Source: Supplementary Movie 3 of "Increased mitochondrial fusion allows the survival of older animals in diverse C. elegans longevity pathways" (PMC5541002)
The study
The authors examine how insulin signalling and a ubiquitin ligase control mitochondrial shape in C. elegans body-wall muscle, and use swimming in liquid as a form of physical exertion. DAF-16 is the FOXO transcription factor acting downstream of insulin signalling.

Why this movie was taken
It documents the behaviour of daf-16(mu86) deletion mutants in the exertion assay. Companion movies show wild-type animals on solid agar and in the same liquid. Here, several adult hermaphrodites are in M9 buffer, in a single grey-scale view with pale worms on a dark background. The text refers to the filmed strains as expressing mitochondria-targeted GFP, but the imaging mode of the movie is not stated and no marker is described for it. Single panel, 41 frames; frame interval, total duration and scale are not given. In the assay itself, plates were rocked gently to stop animals settling; whether they were rocked during filming is not stated.

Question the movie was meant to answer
How do daf-16 mutant adults move in liquid, in terms of body posture, bending and activity, for comparison with wild type?

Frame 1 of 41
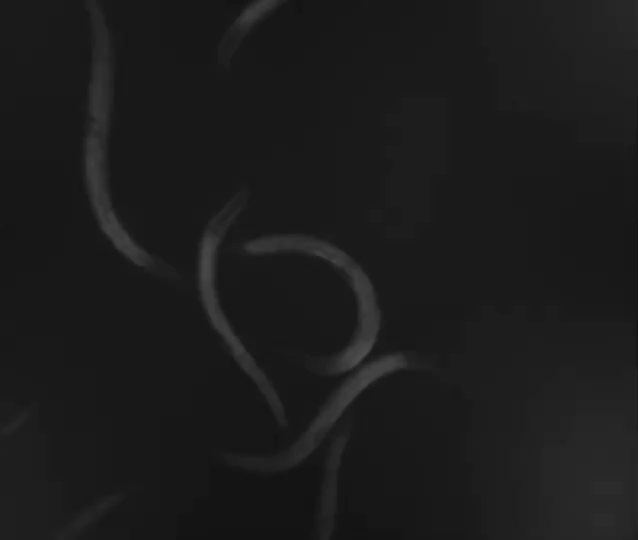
These daf-16(mu86) adults are suspended in M9, where movement depends on body-wall muscle running in dorsal and ventral bands beneath the cuticle. From other work, cholinergic motor neurons contract one side while GABAergic neurons relax the opposite side, and the bend travels along the body. On agar this gives slow crawling in S-shaped waves; in low-resistance liquid, wild-type worms usually switch to faster, C-shaped thrashing of longer wavelength, a sustained load that muscle mitochondria must supply with ATP. The mutants lack functional DAF-16, the FOXO factor that insulin signalling normally restrains, so the movie asks whether their neuromuscular system still drives vigorous swimming.

At this instant the animals hold different postures, so they are not bending in phase. One is curled into a deep, nearly closed C, which shows its body can bend strongly to one side. Its neighbour is curved more gently, and the worm below carries two opposite bends in a shallow S. A longer animal has only a slight bend. The faded body ends probably lie out of focus or are moving. A still cannot separate active strokes from held or passive postures, so beat rate and vigour remain open, and none of this yet marks the mutants as different from wild type.

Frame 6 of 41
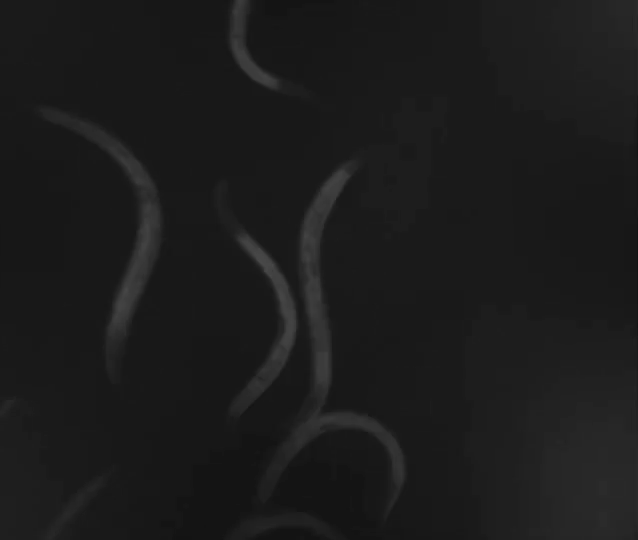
The mutants are swimming actively: body-wall muscle is alternating contraction between dorsal and ventral sides. The long worm bows one way, reverses to bow the other way and reverses again, returning close to its starting posture after about three frames. Its slender neighbour does much the same, while the worm below goes from S to arch to deep U and back to S in about four. In the slender worm a bend sits near one end, then further along the body a frame later, as expected if motor neurons fire in sequence along the cord, though strokes this sparsely sampled leave true beat rate and wave direction uncertain.

The tightly curved animal holds its C for two frames, then opens and bows the opposite way, so that coil was neither paralysis nor a fixed posture. Because the worms keep different timing, rocking of the liquid is an unlikely cause. Losing DAF-16 evidently does not abolish vigorous bending here; comparing its rate or endurance needs wild-type data.

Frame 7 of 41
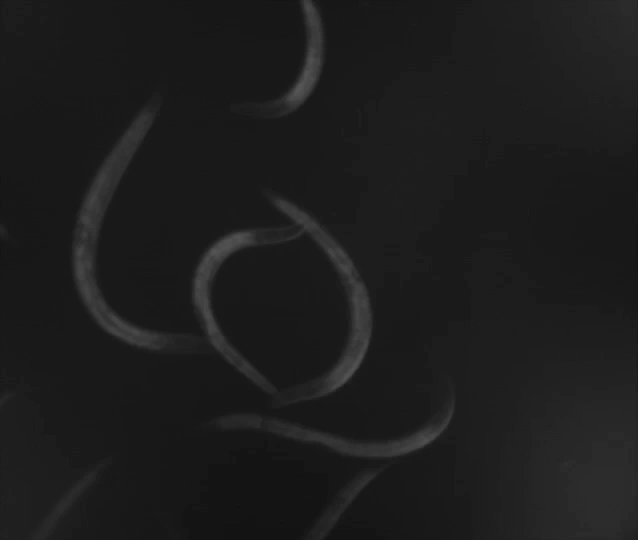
The mutants' motor circuit has switched the contracting side of the body wall within one interval. The slender central worm and the worm beside it on its open side, both bowed one way, now bow the opposite way, while the worm above them reverses in the other direction. A push from the liquid would not easily bend neighbours oppositely, so each animal is probably driving its own stroke. The lowest full worm turns from an arch into an S with a deep hook at one end.

Several animals now form the single broad C expected of swimming. The ring in the centre is two worms with overlapping tips, not one coiled animal.

The slender worm's dim end keeps a crisp outline, so fading there may reflect anatomy, perhaps the pharynx ahead of denser intestine, rather than focus or motion as first suggested. If that is the head, its sharpest bend lies toward the front, fitting waves that start there. Beat rate remains unknown.

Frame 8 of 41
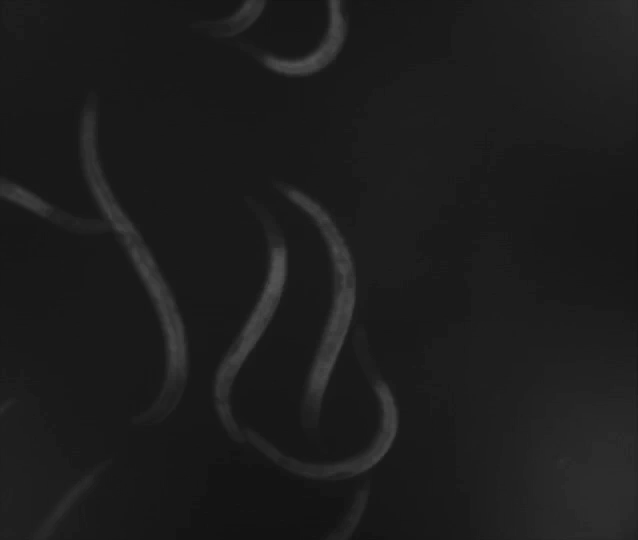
The mutants' swimming wave is caught mid-reversal: motor neurons have switched the contracting side in one half of the body while the other half still carries the previous bend. The long worm, the slender worm and its neighbour were broad Cs and are now S-shaped. In each, the half with the dim, probably pharyngeal end curves the new way (only weakly in the neighbour), and the opposite half keeps its old curvature. If the dim ends are heads, this fits bends starting anteriorly and travelling tailward, though a skipped half-cycle cannot be excluded. A worm entering beside the long animal leads with its dim end, which supports that reading.

The lowest worm instead goes from S to a deep U, so bending amplitude remains high without DAF-16. The visible part of a worm at the lower edge barely moves, so activity may vary between animals, and this also argues against bulk rocking. These S shapes are probably transitions between strokes rather than crawling; beat rate remains unresolved.

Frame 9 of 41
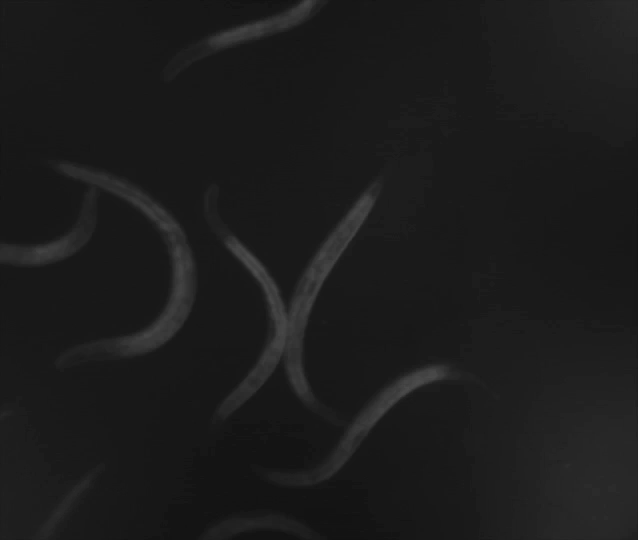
The swimming wave moves on in these mutants: the bend that began in the dim, probable head half of each animal now occupies the trunk. The long worm's frontal bend has taken over the body, turning its S into a broad C. The slender worm's bend has moved to midbody while its dim tip hooks the opposite way, the next stroke starting. Its neighbour's weak front bend has deepened into a full C. The lowest worm goes from U to S, with its dim half reversed and its other half keeping the old curve.

Four animals sharing this sequence supports dim-end-first propagation and makes a skipped half-cycle less likely. If the dim ends were tails, all four would have to be swimming backward together. The wave probably passes along by motor neurons sensing bending in the segment ahead, as other work suggests, and this needs no DAF-16.

The worm at the lower margin again hardly moves, so activity differs between animals.

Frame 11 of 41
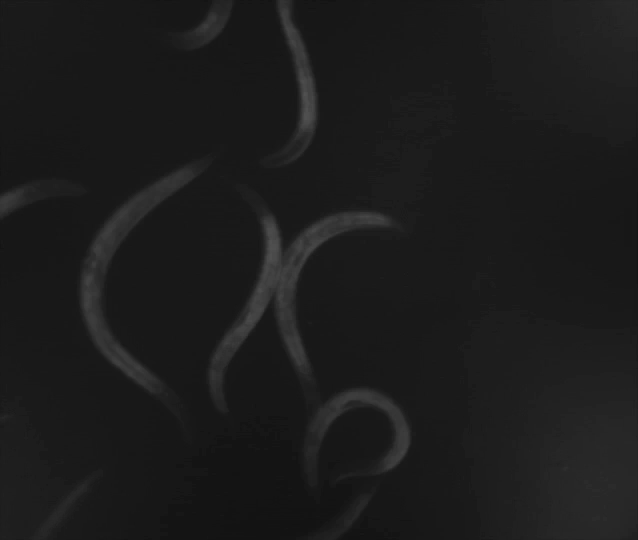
The mutants' body-wall muscle completes another round of alternating contraction, with each bend starting at the dim end and travelling backward. The slender worm shows this best: the hook at its dim tip spreads into a full-body C, then persists only toward the opposite end while the front curves the new way. The long worm passes through an S, dim half first, into a C bowed the other way. Another animal pushes into view dim end first, strengthening the reading of dim ends as heads.

The long and slender worms have each been coming round in about three frames, while the slender worm's neighbour keeps its C longer as the bend shifts rearward, so its rhythm is probably slower, though skipped cycles remain possible. In the lowest worm the bend that began at the dim end deepens into a near-ring as its sharpest part moves away from that end. This is therefore probably a strong travelling bend, and since other coils have reopened, it need not signal failure. The worm at the lower-left margin stays almost still.

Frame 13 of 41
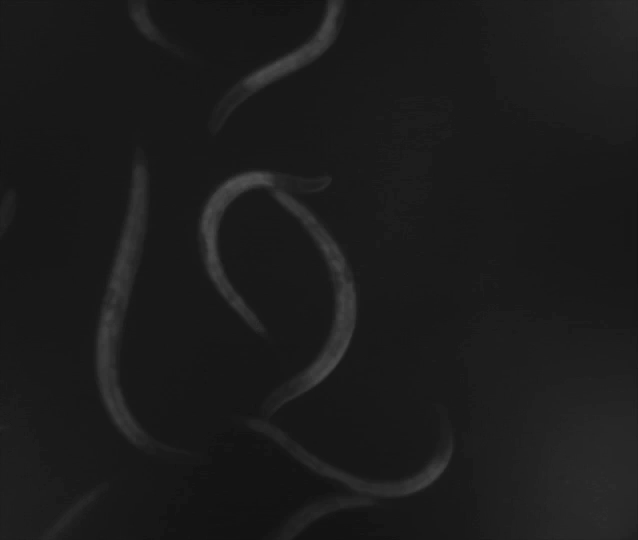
The mutants keep cycling their body-wall muscle at full amplitude, with each new bend still arising in the dim end before it fills the trunk. The slender worm's rearmost bend shifts tailward, then the hook that had formed at its dim tip fills most of the body as a C, while that tip flicks the opposite way again. Its neighbour flattens into a shallow S, dim half first, and becomes a C bowed the other way.

The long worm goes from bowing one way to the other and most of the way back in two frames, in keeping with its three-frame cycle. The neighbour has taken about six frames to return to the C it made at frame 7, so animals of the same genotype differ almost twofold in apparent rhythm. With reversals this close to the sampling limit, true rate stays unknown.

The lowest worm's near-ring opens into an arch, then a reversed U, so that coil too was transient. The lower-left worm barely moves again. Crisp, translucent heads meeting brighter trunks favour pharynx ahead of intestine.

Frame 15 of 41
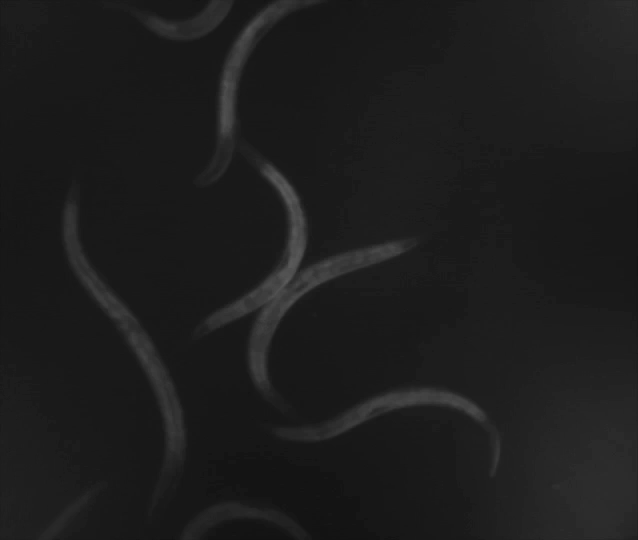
The mutants' motor circuit drives another half-stroke, and in several animals the stages fall in order: the new bend appears at the dim, probable head end, then replaces the old bend toward the other end. The slender worm and its neighbour each pass from a C through an S to a C bowed the opposite way. The long worm deepens its C before its front half reverses, while its rear keeps the old curve. The worm entering above starts the next bend in its translucent head.

The slender worm spends two frames on this half-stroke, a little more than in its earlier three-frame cycles, so its rhythm may be slowing or uneven.

In the lowest worm, too, the reversal starts at the dim end and spreads inward. That end can look like a thin whip, but one frame earlier it shows as a translucent segment nearly as wide as the trunk, beyond a sharp step in brightness, with only one edge brightly lit. It is therefore probably the head, and this worm swims forward like the others. The lower-left worm stays still while its neighbours keep bending at full amplitude.

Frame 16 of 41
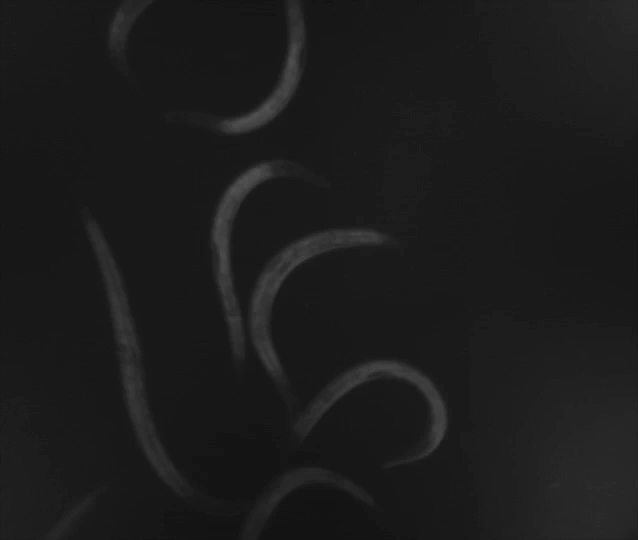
The mutants complete another alternation of muscle contraction, and the head-first bends seen one frame ago can now be followed into the trunk. In the worm entering above, the bend that had started in its translucent head now fills the visible trunk. In the long worm, the former front bend survives only weakly toward the rear, while the front half forms a curve the other way. The neighbour holds its C, but the sharpest curvature has moved from near the dim end to midbody.

The slender worm reverses its C in one interval, curving most in its front half, whereas its previous reversal took two, so its stroke timing is uneven or sparse sampling hides part of the cycle. The lowest worm's arch tightens into a hook behind its edge-lit head and the opposite bend at its other end disappears, as expected of a wave running from head to tail.

The lower-left worm still barely moves, so activity remains uneven among animals sharing this genotype.

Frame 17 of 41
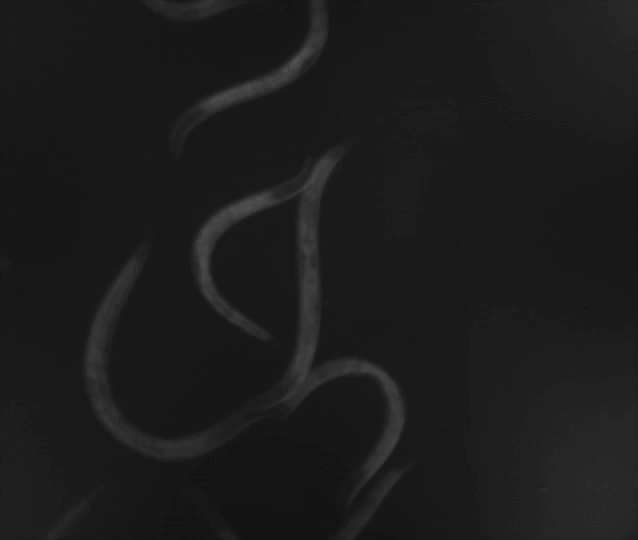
The mutants' motor circuit is carrying each bend from the front toward the tail while the head muscles begin the next one. In the slender worm the C-bend, strongest in the front half a frame ago, now centres on midbody, and the translucent head flicks the opposite way. Its neighbour and the worm entering above are a step further on: the front halves have reversed, and the old bend survives only toward the rear, giving S shapes. In the long worm the front curve has spread into a deep full-body C.

The lowest worm's hook opens at the dim head end as the arch shifts inward, toward the tail, so a fifth animal shows the same head-to-tail order.

The slender worm reversed within the last interval but only advances its bend in this one, so either its rhythm is irregular or sparse sampling hides part of the cycle. Bending still reaches full amplitude without DAF-16, while the lower-left worm remains nearly still.

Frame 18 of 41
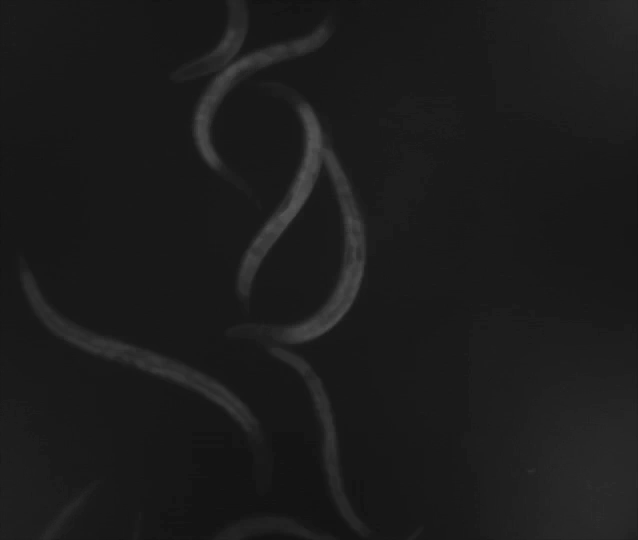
The mutants' swimming wave advances one more step in several animals, and the head movements seen a frame ago predicted where it would go. In the slender worm, the flick of the translucent head has spread to become the bend of the whole front half, while the old bend remains only near the tail. Its neighbour and the worm entering above were S-shaped; in both, the front bend has now taken over most of the body as a broad C, leaving only a trace of the old curve at the rear of the latter. The long worm goes from deep C to S, again front half first.

The lowest worm's arch moves on toward its tail, the end near the neighbour's head, and its own front begins to curve the other way, so its wave also runs head to tail.

Contraction handed from segment to segment, probably through stretch-sensitive motor neurons, would give this order. The coordination therefore appears intact without DAF-16. The lower-left worm still hardly moves, so it remains unclear whether it is resting or impaired.

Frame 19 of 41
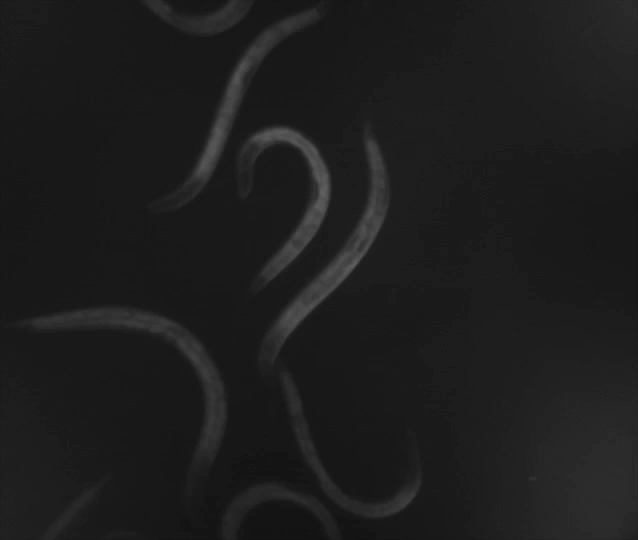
The mutants' swimming wave passes to its next stage, and animals one step apart in the cycle swap shapes. The neighbour and the worm entering above, broad Cs a frame ago, become S-shaped: muscle in the translucent-headed front now pulls the new way, while the old bend survives toward the tail. The slender worm and the long worm go from S to a dominant single bend as the front curve takes over the trunk and the old rear curve fades. In the slender worm that bend is a deep hook, so contraction remains strong at midcourse.

The lowest worm loses its arch at the tail end, while a deep opposite U fills the front half behind the translucent head, the same head-first order as in the others.

The neighbour and the upper worm took two intervals to go from S to C to the opposite S, about half a cycle unless strokes are missed. The lower-left worm shifts only slightly, but too little of it is visible to call it inactive.

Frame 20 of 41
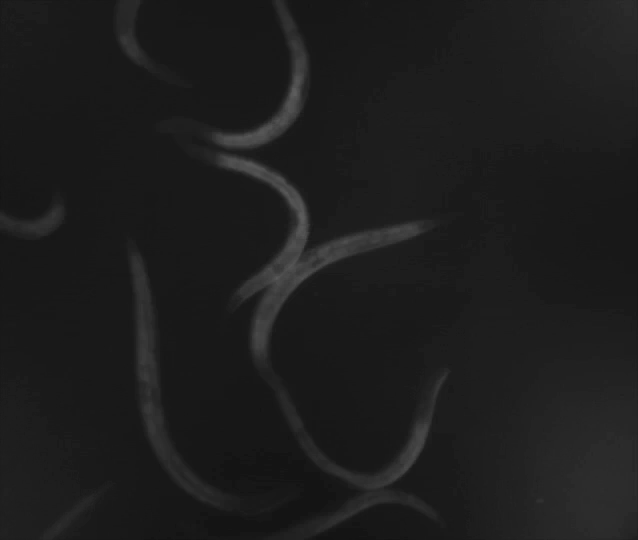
The mutants' motor circuit completes the stroke begun a frame ago. In the upper worm and the neighbour, the bend held by the translucent-headed front has taken over the trunk, turning both from S to broad C. Their Cs curve in opposite directions, again pointing to each animal's own muscle rather than the liquid. In the slender worm the deep hook has travelled from behind the head to midbody, and the head has opened out and begun to curve the other way.

The upper worm and the neighbour have both stepped S, C, S, C over four frames. For the upper worm this fits a four-frame cycle; the neighbour's earlier cycles took five to six, so the two are probably only briefly in step. The long worm reverses its whole C in one interval, so it is faster or undersampled.

The lowest worm's U widens as its head end straightens, its translucent width now clearly visible, and the bend moves toward the tail. The visible part of the lower-left worm does not move. Bend hand-off thus remains coordinated without DAF-16, but endurance is untested here.

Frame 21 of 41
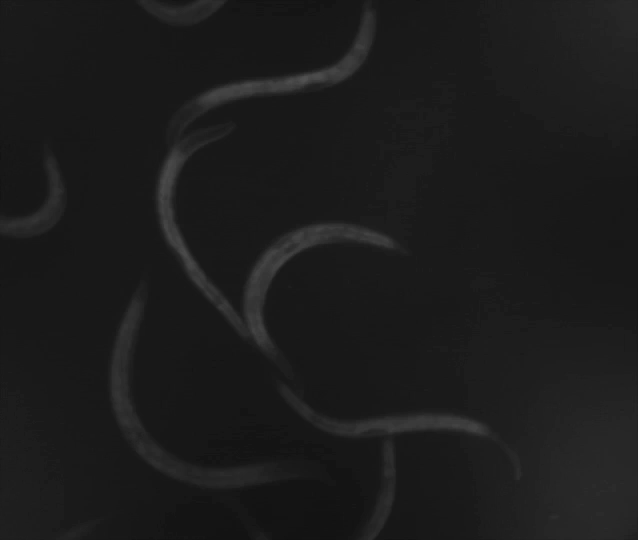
The mutants' motor circuit starts the next half-stroke, again from the front in most animals. The upper worm goes from C to S as its translucent head curves the new way while the old bend persists in the rear trunk. In the slender worm, the slight head reversal of a frame ago has become a strong front bend, and the rear has straightened, so contraction has switched sides over much of the body within one interval. The long worm deepens its C as the bend shifts toward midbody.

The neighbour keeps the same C, with the bend further toward the tail, so it has already fallen out of step with the upper worm, as its slower cycle predicts.

The lowest worm's head hooks opposite to its former U, which survives weakly toward the tail. The head now looks whip-thin because only one edge of the translucent segment is lit; a frame ago its full width showed. The lower-left worm, long nearly still, now slips partly out of view.

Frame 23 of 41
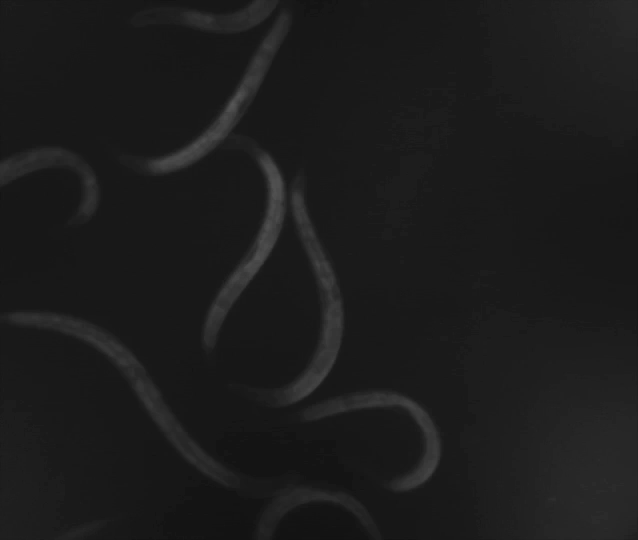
The mutants' motor circuit runs through another half-stroke or more, with the front again leading. In the slender worm the bend first shifts to midbody while the translucent head flicks the opposite way; that flick then becomes the whole front bend, leaving only a weak old curve near the tail. The neighbour, which had held its C, now goes through an S, dim end first, to a C bowed the other way, so that hold was part of its slower but continuing rhythm. The long worm reverses its C, then starts another reversal in its dim-ended half.

The upper worm goes from S to C, then largely reverses with its rear nearly straight instead of forming a clear S, so its sequence of shapes varies from cycle to cycle.

In the lowest worm the hook behind the head deepens and moves toward the tail, replacing the old U, another forward-swimming stroke. Only the tip of the lower-left worm remains in view, while worms partly visible at the left and lower edges bend strongly.

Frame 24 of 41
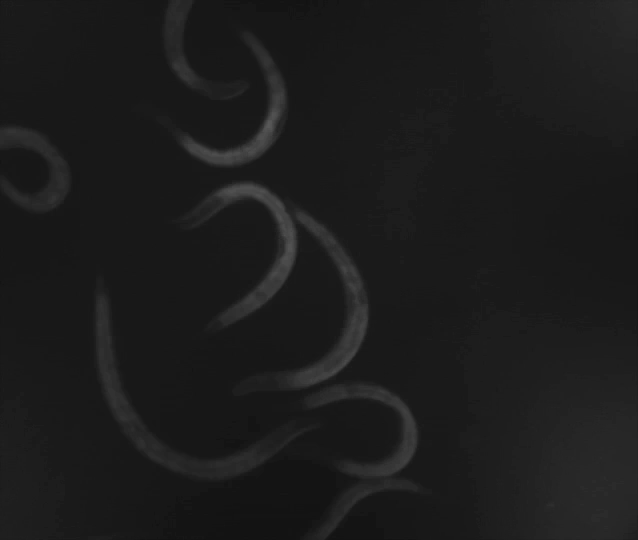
The mutants' motor circuit hands the bends begun in the front on to the rear, completing a half-stroke in several animals together. The slender worm and the long worm go from S to deep C: the curve that led in the dim, probable head half now fills the trunk, and the old rear curve is gone. The upper worm keeps its side of contraction, but its nearly straight rear is now recruited, so a shallow bow becomes a deep C. The neighbour also holds its C while the bend shifts from near the head toward midbody and the head straightens.

In the lowest worm the hook has likewise moved back from the head into the trunk, and this animal has now kept the same side contracted for about three frames, longer than in its early strokes. The worm at the top margin reverses its visible head bend, and the one at the left edge curls almost into a ring.

The lower-left worm has almost left the view after withdrawing over the last few frames, so it was not wholly still, and its earlier stillness cannot be read as weakness.

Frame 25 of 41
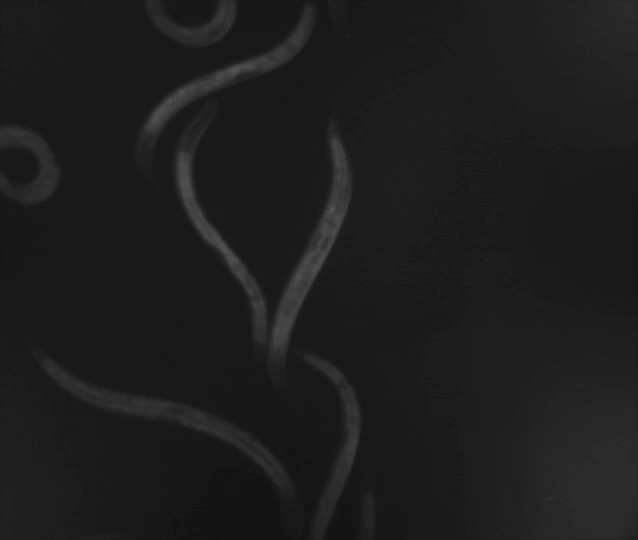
The mutants' motor neurons are starting the next half-stroke, with front muscle switched to the opposite side while the rear still carries the last contraction. The slender worm, its neighbour, the upper worm and the long worm all go from C to S: each translucent-headed half curves the new way, and the old bend survives toward the tail. Four animals repeating this order again favours head-to-tail propagation without DAF-16.

These animals now reach the same stage together after keeping different timing earlier. The slender, neighbour and long worms had already reversed their fronts in the same interval several times, as animals with different rhythms will do by chance, so coincidence is the simpler reading. A push from the liquid is unlikely because a frame ago the long worm bowed opposite to the other three. Contact between crowded worms could also couple them, but one interval cannot show it.

The lowest worm probably unfolds its deep U into a shallow S with one end leaving view, though its identity is less secure here. The top-margin worm, in contrast, bends into a tight U, and the left-edge worm holds its near-ring, so the match does not extend to every animal.

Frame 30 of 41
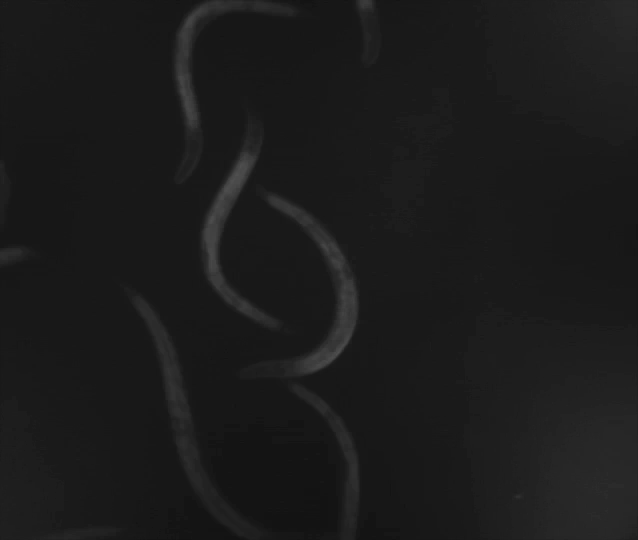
The mutants' motor circuits keep producing full-amplitude head-to-tail strokes, but the four animals are no longer at the same stage. The slender worm runs S, C, opposite C and back to S over four intervals, then forms the first C again. It now takes about four frames per cycle, against three at the start, unless whole cycles are missed. The upper worm follows nearly the same sequence, its translucent head now starting the next reversal slightly earlier. The neighbour instead keeps one side contracted for about three frames as the bend shifts tailward, then its head hooks over and it becomes the opposite C. The long worm returns to its left-bowed posture after only about three.

Separate rhythms of this kind would bring the animals into step now and then and out again, which is enough to explain the earlier match. The slender and upper worms, whose heads lie close together, could still be coupled by contact.

The left-edge worm stays coiled through frame 28, and afterwards only a tapered tail shows near that place, so the coil has probably opened. From other work, swimming worms sometimes stop and curl into an O shape [PMC4102393]. The top-margin worm's visible part also stays tightly curved before mostly leaving view, so active holding and weak swimming cannot be separated there.

